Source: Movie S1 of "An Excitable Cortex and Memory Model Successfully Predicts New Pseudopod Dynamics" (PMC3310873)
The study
The authors ask how crawling Dictyostelium discoideum amoebae place successive pseudopods in space and time. They compare a computer model with tracks of live cells, using software that finds membrane extensions by comparing successive cell outlines and groups them into pseudopods.

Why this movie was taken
It is an example track, the one used for Figure 3. A vegetative AX2 cell moves freely on a glass coverslip under buffer, with no external chemoattractant gradient. Green is GFP-myosin II; red is mRFP-LimE, which labels polymerizing actin. The two markers were chosen to help detect the whole outline, front and rear. Confocal, several z-slices; one panel. Each channel is rescaled in every frame, so brightness cannot be compared between frames. Drawn by software: white outline, current frame; cyan outline, next frame; white arrow, a pseudopod being extended; the arrow turns gray when extension stops. Frames are 2 s apart; printed clock 2 to 248 s. No scale bar is given.

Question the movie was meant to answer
Where, when and in which directions does a freely moving cell extend pseudopods, and how long does each extension last?

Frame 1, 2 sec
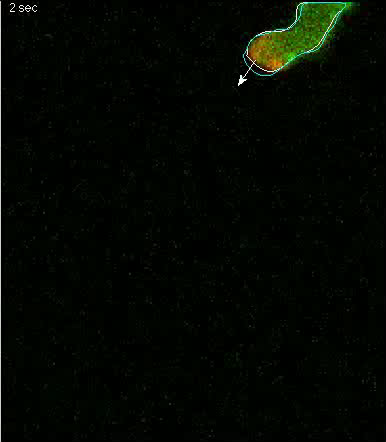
A vegetative Dictyostelium amoeba crawls by coupling two actin systems. At the front, Arp2/3-nucleated branched actin pushes the membrane out as a pseudopod, and LimE binds the newly polymerized filaments. Along the sides and rear, myosin II filaments contract the cortex, which in other work suppresses lateral protrusions and pulls the tail forward. With no attractant gradient to read, this cell must place each pseudopod using internal cues: spontaneous excitation of the actin machinery, plus whatever memory its polarity provides. The tracking asks where each extension starts, which way it points and how long it lasts.

The cell is already polarized and extending. LimE is enriched in the rounded leading lobe, strongest near its margin, so actin is polymerizing there, while myosin II dominates the body behind and is concentrated at the flank just behind the lobe. The outline two seconds later bulges beyond the present one mainly at this lobe, and the software marks one active pseudopod there. The flanks shift far less, so growth is concentrated at a single front. The tail lies outside the field, so neither its retraction nor myosin II at the very rear can be judged yet. When this pseudopod began is also unknown.

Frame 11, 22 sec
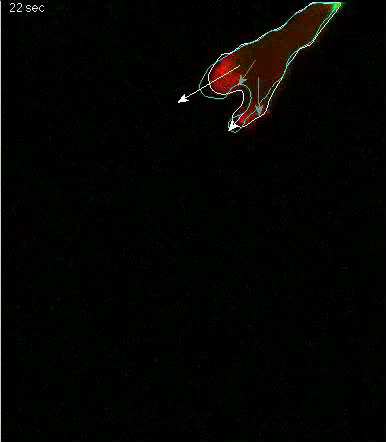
The cell has split its single front into two competing ones, keeping its heading while changing which patch of cortex pushes. A second pseudopod started beside the first by 6 s. The first had stopped by 10 s, while the second continued until 16–18 s, lasting roughly 10–12 s. By 14 s a third had emerged on the opposite side of the front, and by 18 s a fourth had grown from the second's tip, bending back toward the original heading. LimE marks both active tips, so actin is polymerizing in each.

Between them, where the first pseudopod ended, the membrane is now withdrawing into a cleft. Probably spent actin excitation leaves a local refractory zone while neighbouring cortex can still fire, though tension between the two lobes could also deepen the cleft.

Myosin II is concentrated in the narrowing rear now entering view, consistent with a contracting tail. The body's apparent loss of myosin II may only reflect rescaling to this bright rear. The broader lobe advances most, but neither front has yet won.

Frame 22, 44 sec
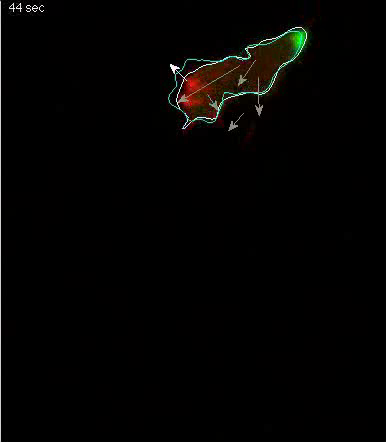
The cell has resolved its two-front competition: the broader lobe, the third pseudopod, kept going while its rival was lost. The fourth had stopped by 26 s and its lobe drops out of the outline at the same time, leaving a LimE-positive piece. This piece almost disappears by 32 s, then brightens again at 34–38 s about a tenth of a cell length away, and fades from 40 s. The body's LimE stays steady meanwhile, so rescaling does not explain it; a thin tip lifted off the glass and moving through the imaged slices is more likely than a fixed adhesion.

The winner stopped between 30 and 32 s, after roughly 16–18 s. A fifth pseudopod then fired briefly from its side, and by 40 s no pseudopod was marked active. By 44 s a sixth was growing from the opposite side of the front, near a corner where LimE had gathered by 34 s. The front first hollowed between its corners but now bulges again where the third ended, so any refractory period there probably lasts about 10–12 s or less.

Myosin II stays capped at the rear, which advances while the front stalls, shortening the cell. This fits continuing tail contraction while the front switches pseudopods.

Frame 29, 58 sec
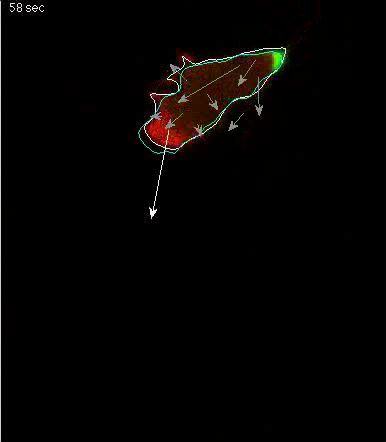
The cell has again narrowed a many-pronged front to one pseudopod and is turning toward it. While the sixth extended, a seventh started at the opposite corner by 46 s and an eighth beside that by 48 s. LimE spread across the whole front, so actin was polymerizing at several sites at once. All three had stopped by 54 s, the sixth after about 6–8 s. A ninth flickered out by 56 s, while a tenth, begun by 54 s next to the seventh and eighth, is still growing.

LimE now concentrates in this lobe as the sixth's side pulls back into ragged points, probably still adhering to the glass. Competition for shared actin activators, or rising membrane tension, could let one patch win. The winner's position beside recent pseudopods fits local memory.

Myosin II remains capped at the advancing tail, so the rear keeps its identity while the front reorients.

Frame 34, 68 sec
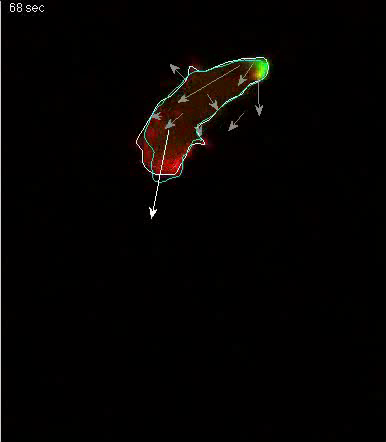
The cell is turning by steering one long-lived pseudopod instead of firing new ones. The tenth is the only one marked active throughout; begun by 54 s, it has lasted at least 14 s, already close to the third's lifetime. Its pushing zone moves, though. LimE first fills the lobe, then by 64–66 s breaks into patches along a broadened margin, and by 68 s is strongest at the tip. The next outline advances there while the outer flank pulls in, narrowing the lobe and bending the cell.

So one tracked pseudopod can contain an internal contest between actin patches. Probably the excited zone travels along the cortex, leaving spent membrane to retract; competition for shared activators could look the same.

The ragged points left by the sixth's retreat mostly smooth out by 60 s, as expected if adhesions release. Small spikes then appear on both flanks without growing into pseudopods. The myosin II cap stays at the tail, whose advance slows after about 64 s, so front extension and tail retraction are not locked in step.

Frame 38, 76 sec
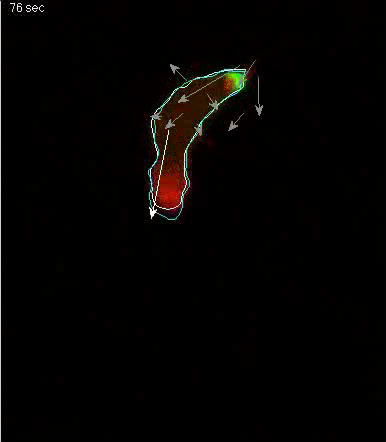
The cell is committing to its turn: the tenth pseudopod has become a single sustained front, and no new one is marked. Active since at least 54 s, it has outlasted the third's 16–18 s by several seconds.

Actin polymerization leaves the outer shoulder, where LimE fades by about 72 s as that membrane pulls in, and concentrates in the lobe. This resolves the internal contest noted earlier. The lobe first sits on a narrow neck, then advances faster after about 72 s while the neck widens, probably as cytoplasm moves forward. LimE fills the rounded lobe instead of marking discrete edge patches, fitting one broad zone of excitation.

The flank spikes flatten into smooth sides. Either adhesions released or the extending front raised membrane tension; the frames cannot separate these.

The myosin II-capped tail also quickens after about 70 s, consistent with contraction, although pull from the front could contribute. LimE also gathers at the inner edge of the cap, so some actin is assembled at the rear without pushing it out. A faint LimE-positive trace just behind the tail at 76 s may be an adherent remnant.

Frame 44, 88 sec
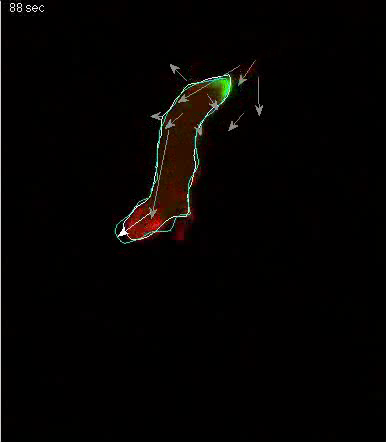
The cell ends its long turn by handing the front to a new pseudopod, which swings it back toward its original heading. The tenth stops between 78 and 80 s, after about 24–26 s. An eleventh has begun by 80 s from the side of its tip, roughly 45° away, and is still growing at 88 s. Growing from existing front membrane keeps the cell polarized while it turns. The tenth's veer followed by this opposite turn resembles the zigzag of splitting pseudopods known from starved Dictyostelium, where splits diverge by about 55–60° and mostly alternate [PMC2668753], though one reversal cannot establish alternation.

LimE fills the lobe at 80 s, then by 84 s breaks into patches at the eleventh's corner, in the middle of the lobe and in a flank bump; the opposite corner is dimmer, with a cleft between the corners. Only the eleventh's corner advances. The other thins to a prong and by 88 s is a LimE-positive remnant outside the outline, probably still adherent. Local inhibition or tension could explain the cleft. The flank bump fades without becoming a pseudopod.

Myosin II stays capped at the tail, which barely moves until about 84 s, then advances.

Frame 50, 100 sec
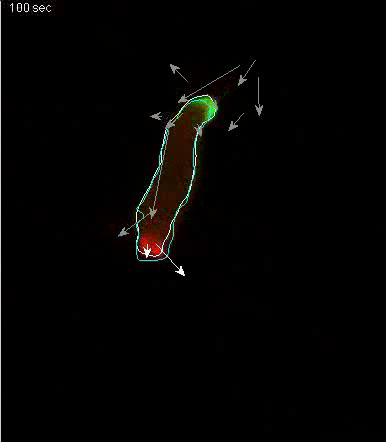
The cell abandons its latest turn: the eleventh pseudopod loses to a lobe beside it, so its swing toward the original heading did not last. The eleventh stops between 88 and 90 s, after roughly 8–10 s. By 92 s LimE is strongest in a lobe between it and the tenth's old tip, with a cleft dividing the two. By 94 s the eleventh has collapsed to a faint remnant outside the outline. A twelfth pseudopod, marked by 96 s, extends that lobe along the body axis, so actin was pushing there before the software called an extension.

By 100 s a thirteenth starts on the side opposite the eleventh, fitting alternation, though the intervening straight twelfth makes this imperfect. Probably the eleventh's spent cortex was refractory, or competition for activators favoured its neighbour.

The myosin II-capped tail advances steadily, then quickens and rounds up, consistent with contraction. The tail gains on the front, so the cell shortens slightly and straightens.

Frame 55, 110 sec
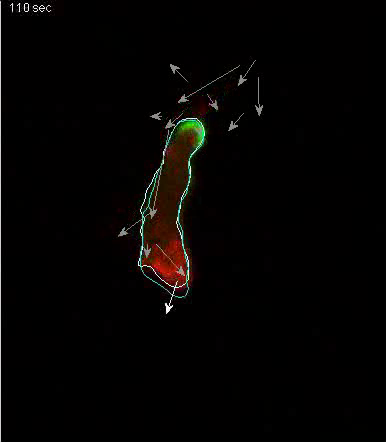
The cell steps its front sideways, again building each pseudopod on the last, and fires one that is marked as pointing back. The twelfth stops between 100 and 102 s, after about 4–6 s. The thirteenth continues until 108–110 s, lasting roughly 8–10 s, and by 110 s a fourteenth starts at its tip, its marked direction angled back toward the twelfth's side. That order is compatible with alternation, but the twelfth and thirteenth both turned toward the same side, so the case is weak. The tip itself still pushes straight ahead at 110 s, so no return turn has yet happened.

LimE spans the broadened front by 104 s, separates toward both corners by 106 s, then favours the thirteenth's lobe. The twelfth's corner stalls as a point. By 110 s the next outline fills the hollow beside it, so actin excitation is probably spreading sideways from the winning lobe into recently quiet cortex.

The myosin II-capped tail advances quickly until about 106 s, then slows as the front speeds up, lengthening the cell slightly. This again shows the ends working out of step. A faint LimE-positive trace behind the tail could be adherent material left on the glass.

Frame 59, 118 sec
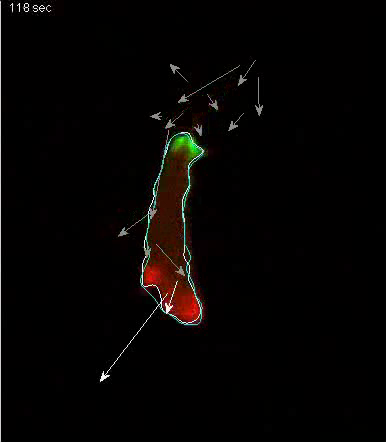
The cell is again running two actin zones across its front, and it starts a new pseudopod between them. The fourteenth, still active after at least 8 s, advances steadily and slows only near 118 s. LimE first spans the front, and by 114 s it separates into the advancing lobe and the twelfth's old corner. That corner moves forward until about 114 s, then stalls although LimE remains, so polymerization alone does not guarantee extension. Adhesion, membrane tension or limited activator supply could hold it back.

The hollow between them fills, reopens by 114 s, and at 118 s is about to fill again as a fifteenth starts there, aimed toward the twelfth's side. The fourteenth's lobe does not follow its marked direction: its tip goes straight until about 114 s, then leans toward the thirteenth's side. The marked direction probably includes the filling hollow, so any real return turn may only now begin.

The myosin II-capped tail lags the front, lengthening the cell, and is drawn into a side point, probably still adherent.

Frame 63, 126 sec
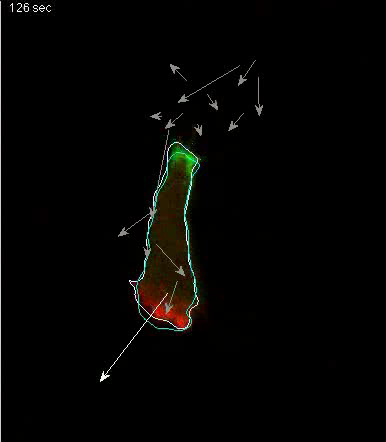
The cell begins its return turn by merging its two actin zones into one front and giving up the fourteenth pseudopod's outer edge. The fourteenth stops between 120 and 122 s, after roughly 10–12 s, while the fifteenth, begun by 118 s, remains active. By 120 s the hollow has filled, and after 122 s the fourteenth's outer side pulls in, leaving a blunt point and a faint trace outside the outline, probably adherent membrane.

LimE changes from two patches into a nearly continuous band along the front by 126 s, suggesting that excitation spread between them. The twelfth's old corner moves outward again until about 124 s, so its stall was temporary. The front mostly broadens sideways at first; at 126 s the next outline bulges toward the fifteenth's side. This supports a left-right sequence, with the nearly straight fourteenth in between.

The myosin II-capped tail creeps forward, then the next outline shows a sharp retraction at 126 s, perhaps as adhesions release under contraction.

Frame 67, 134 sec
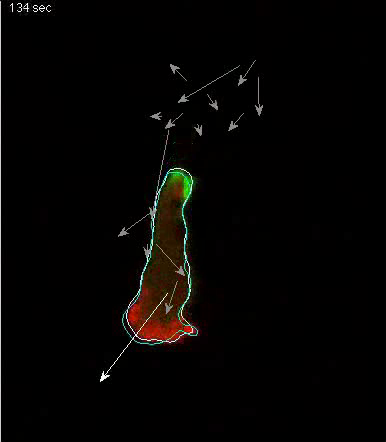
The cell now carries out its return turn by shifting its pushing zone toward the fifteenth pseudopod's side. The fifteenth stays active, so it has lasted at least 16 s. The front advances fastest up to about 130 s, then mostly widens toward that side. LimE spreads around that shoulder while still lining the leading margin, consistent with excitation recruiting neighbouring cortex.

The twelfth's old point is absorbed by 128 s. At the opposite corner, on the thirteenth's side, the flank pulls in and leaves a thin LimE-positive prong by 134 s. The next outline pushes it slightly outward and cuts a cleft beside it. It is not marked as a pseudopod: it could be a new weak protrusion or a remnant held by adhesion.

The tail retracts quickly at first, then progressively slows, shortening the cell. Its side corner rounds off as myosin II concentrates along that flank. A sudden adhesion release followed by relaxing tension would explain this, though it is not seen directly.

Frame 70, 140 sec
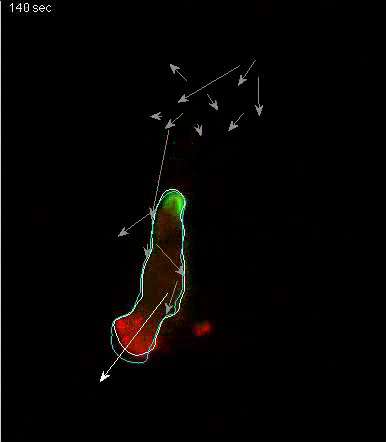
The cell completes its choice of front: the fifteenth pseudopod becomes a single, narrower lobe as the opposite corner is abandoned. It has lasted at least 22 s, approaching the tenth's 24–26 s. LimE, spread across the whole front at 134 s, withdraws from the thirteenth's side and fills this lobe. The membrane there pulls in sharply after 136 s, leaving a neck, while the lobe's advance speeds up.

The prong reaches slightly outward until 136 s, then is left outside the outline as a bright LimE-positive spot that barely moves by 140 s. That favours an adherent remnant over a lasting rival pseudopod, although its early outward growth suggests it may have pushed briefly. Its LimE persists, so actin can remain assembled where extension has failed; a thin connecting strand could be missed.

Myosin II re-forms a fuller tail cap, still biased to one flank. The tail accelerates until 140 s and outpaces the front, shortening the cell, which fits contraction with adhesion release; the next outline shows it slowing again.

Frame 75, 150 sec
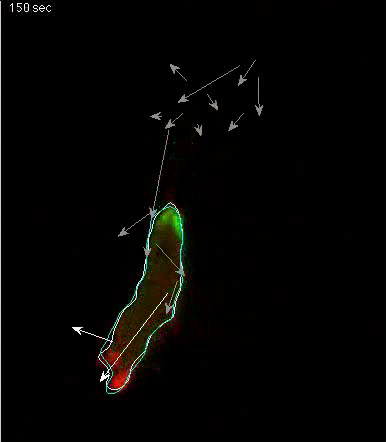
The cell splits its front again: the fifteenth pseudopod breaks into two actin zones, and a sixteenth is marked by 150 s. The fifteenth remains active after at least 32 s, outlasting the tenth's 24–26 s. LimE fills its lobe until about 144 s, then separates by 146 s into the tip and a corner on the twelfth's side, with a cleft between. The corner pushes out by 148 s without being called a pseudopod; the sixteenth is instead marked on the flank just behind it, roughly 70° from the fifteenth. This second departure toward the same side breaks simple alternation; spent actin excitation or tension could explain the cleft.

A prong on the thirteenth's side is lost by 148 s, leaving a faint LimE-positive remnant. The earlier bright remnant is gone by 142 s, within one 2 s step. That is abrupt for gradual disassembly, so it may have left the imaged slices or been pulled away, though fast actin loss is possible.

The tip advances steadily, then slows after about 148 s. The myosin II-capped tail moves more slowly overall, lengthening the cell.

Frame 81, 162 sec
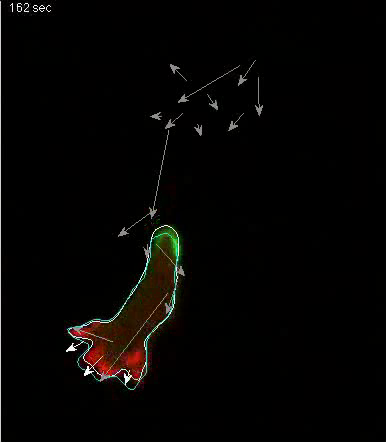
The cell gives up its longest-lived front and rebuilds from the side, then breaks this new front into rival zones. The fifteenth pseudopod stops between 150 and 152 s, after about 32–34 s. Its tip thins to a hook by 154 s and at 156 s is a LimE-bright remnant outside the outline, gone by 158 s.

The sixteenth lasts about 10–12 s, stopping between 160 and 162 s. It grows from the flank, while the corner ahead of it withdraws. LimE spreads from there across a broad front by 156 s, then separates into three zones with hollows between. A seventeenth starts by 156 s, turned back toward the old heading; an eighteenth by 160 s on the thirteenth's side; a nineteenth by 162 s beside the sixteenth's tip. Probably local inhibition or limited activators divide the excited cortex.

The myosin II-marked tail barely moves until about 158 s, then retracts faster, so the cell shortens first by losing its tip, then by pulling in its rear.

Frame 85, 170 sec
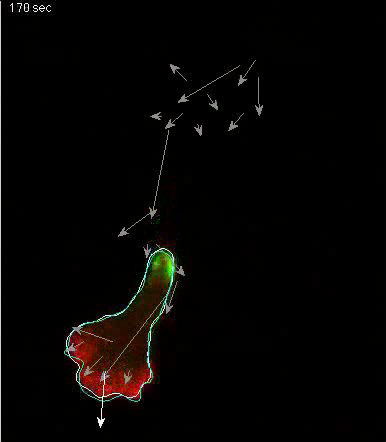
The cell pulls its rival actin zones back into one broad front and starts pushing along its old heading again. A twentieth pseudopod begins by 164 s in the hollow between the seventeenth and eighteenth, and by 166 s that hollow has filled. The eighteenth stops by 164 s after about 2–4 s, and the seventeenth by 166 s after about 8–10 s.

LimE merges from separate patches into a band along this margin, so the hollows I linked to local inhibition were short-lived gaps. The twentieth starts close to where the fifteenth ended about 12–14 s earlier, so that cortex has probably recovered its excitability.

The nineteenth rounds the sixteenth's point into a side lobe and stops by 170 s, after about 6–8 s. The lobe keeps its own LimE zone behind a notch, so it has not fully merged.

The myosin II-capped tail retracts quickly until 166 s, then slows, leaving the cell shorter and fan-shaped; the front also slows.

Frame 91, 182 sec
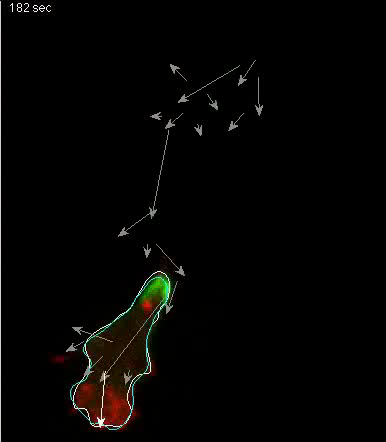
The cell trims its broad fan to one front: the twentieth pseudopod keeps growing while the lobes on both sides are lost. Still active after at least 18 s, it is the only one marked. The nineteenth's lobe loses its LimE by 172 s, thins to a point and is outside the outline by 176 s as a slowly fading, probably adherent remnant. At the eighteenth's corner, a LimE-rich prong extends until about 174–176 s, then is cut off by 178 s, so actin can push there briefly without becoming a tracked pseudopod. Limited activators or tension from the winning lobe could explain both losses.

LimE fills the lobe, then separates into patches by 182 s as its advance slows and its sides widen, perhaps a prelude to another split.

The myosin II-capped tail retracts mainly at 172–176 s, nearly pauses, then moves again. A LimE spot just ahead of the cap strengthens by 182 s; it could be actin at an internalized vesicle or an adhesion, though rescaling may exaggerate it.

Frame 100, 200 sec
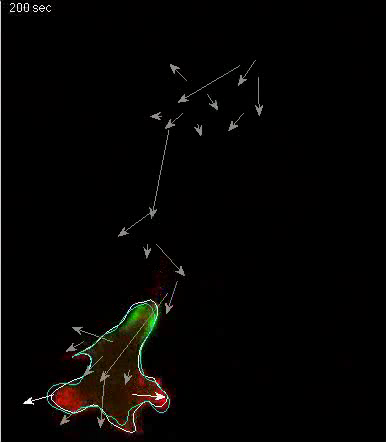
The cell splits its front into opposing sideways pulls, so it spreads while its forward advance stalls. The twentieth pseudopod stops by 186 s, after about 20–22 s. LimE has by then divided into two strong zones on either side of its tip, supporting the split suspected earlier. By 188 s a twenty-first starts on the twelfth's side and a twenty-second on the thirteenth's. The twenty-first ends by 194 s, but by 198 s a twenty-third renews its lobe, pointing almost opposite the still-active twenty-second.

A central LimE-positive lobe, never marked as a pseudopod, pushes forward after about 194 s; by 200 s it loses LimE and starts retracting. Competition for activators or tension from both arms could explain this.

The myosin II-capped tail retracts quickly until 186 s, then creeps, shortening the cell. A flank spike reaches toward the nineteenth's remnant, probably an adherent strand. The LimE spot near the tail fades by 188 s, fitting transient actin on a vesicle, though a short-lived adhesion remains possible.

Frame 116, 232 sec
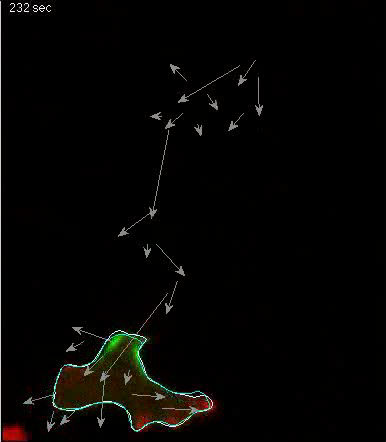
The cell stretches between two opposing fronts, then the arm on the twelfth's side loses, without a new heading being settled. The twenty-second stops by 202 s, and by 206 s the central lobe has pulled in to a concave edge. From 204 s a twenty-fourth grows from one arm and a twenty-fifth renews the other, so each arm keeps refiring from its own recent front. The twenty-third stops by 210 s and the twenty-fourth by 212 s; that arm loses LimE by about 220 s and retracts. The twenty-fifth also stops by 220 s, after 14–16 s, but LimE persists at its tip.

After 226 s the losing arm's rear-facing flank bulges with little LimE, perhaps pressure-driven, while the other arm grows LimE-positive points; none is marked. A bright object outside the outline, probably another cell, may make LimE look dimmer through rescaling.

The tail retracts quickly at 202–208 s, then nearly stalls, probably held by the opposing arms, and myosin II spreads from its cap along the concave flank.

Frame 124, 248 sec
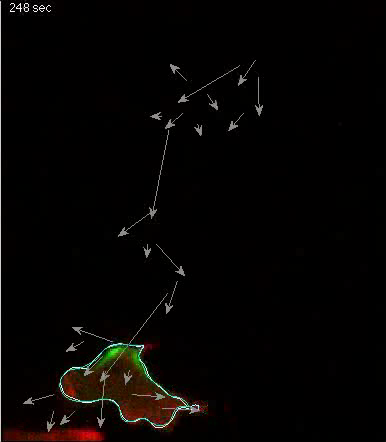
The cell gives up its sideways pulls without choosing a new front, and no pseudopod is marked through 248 s. That makes at least 28 s without a marked extension. The thirteenth's-side arm, which had looked like the winner, also fails: its broad LimE-bright tip tapers by 238 s into a thin strand. The strand lengthens slightly until about 242 s, then shortens with a small knob on its end, probably a tether still adhering to glass.

Actin does not fall silent, however. The points at this arm's base soften into low lobes by 242 s, but between 244 and 246 s one surges outward again, and LimE is raised in it. It starts to pull in by 248 s and is never marked. The twelfth's-side arm holds its reach until about 240 s, then retracts and rounds up. LimE gathers at its blunt end by 248 s, where the edge nudges slightly outward, so a restart is possible but unproven.

The myosin II-capped tail advances until about 240 s, then stalls. It moves before the twelfth's-side arm withdraws, so being held by both arms cannot fully explain its earlier stall. A LimE-edged point near the tail by 246 s may be an adherent strand.

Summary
The amoeba crawls by polymerizing actin at its front while a myosin II-rich cortex marks its rear. Within the front, patches of actin compete, and each win or loss steers the cell. LimE marks the pushing lobe at 2 s, and myosin II caps the tail once it enters view, by about 22 s. The front repeatedly splits and resolves: two lobes at 22 s, several prongs by 48 s, then one pseudopod that turns the cell (54 to 78–80 s). The heading then swings one way and back, leading to the fifteenth pseudopod, the longest (118 to 150–152 s). The front breaks into three zones by 162 s, regains one heading until about 184 s, then splits into opposing arms from 188 s. Both arms fail, and from 220 s no extension is marked. The tail keeps its myosin II throughout but advances in bursts, out of step with the front. Competition for activators, local refractoriness and membrane tension could each explain the choices; the movie cannot separate them.

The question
For this cell, the movie answers clearly where and when, and partly in which directions. Twenty-five pseudopods were marked, nearly all on or beside a recent front and none from the myosin II cap (22, 76, 126, 162 s). The sixteenth, from the flank just behind the front, comes closest to an exception. Extensions lasted from about 2–4 s to 32–34 s, with a median of 8–10 s. One pseudopod was active in most frames, two or three in about a quarter (48, 162 s), and none from 220 to 248 s. Most pointed forward or obliquely. Starved cells in other work mostly alternate right and left when pseudopods split [PMC2668753]. Here marked turns from the tenth to the sixteenth went one, two, then three times to the same side, and opposing arms grew at 188–206 s, so strict alternation fails. One cell cannot establish a rule. The first start is unknown, and the software missed brief prongs and a late lobe (246 s). The fourteenth's arrow also differed from where its tip went.

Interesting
1. LimE persists where membrane does not advance: the twelfth's corner stalls at 114–118 s while still LimE-bright, then moves again by 120 s. Tension or adhesion may block productive pushing. I am fairly sure of this brief uncoupling, though not its cause. Membrane-tension measurements with simultaneous TIRF imaging of actin could test this.

2. Lost pseudopods leave LimE-positive remnants outside the outline, but they behave differently. One stays near its site and fades over about 12 s (176–188 s), fitting adherent membrane. Two vanish within 2 s (by 142 and 158 s), and one disappears and returns displaced (32–34 s), suggesting thin tips leaving the imaged slices. A membrane dye with interference reflection imaging, compared with talin-null cells, would show which are attached.

3. The rear keeps its myosin II after the front loses direction (206–248 s), while myosin II spreads along the concave flank. Rear identity may therefore not need a winning front; I am moderately confident. A bright object, probably another cell, nears late, but the split began earlier. Local optogenetic Ras or Rac activation, or blocking actin assembly, while tracking myosin II could test independence.

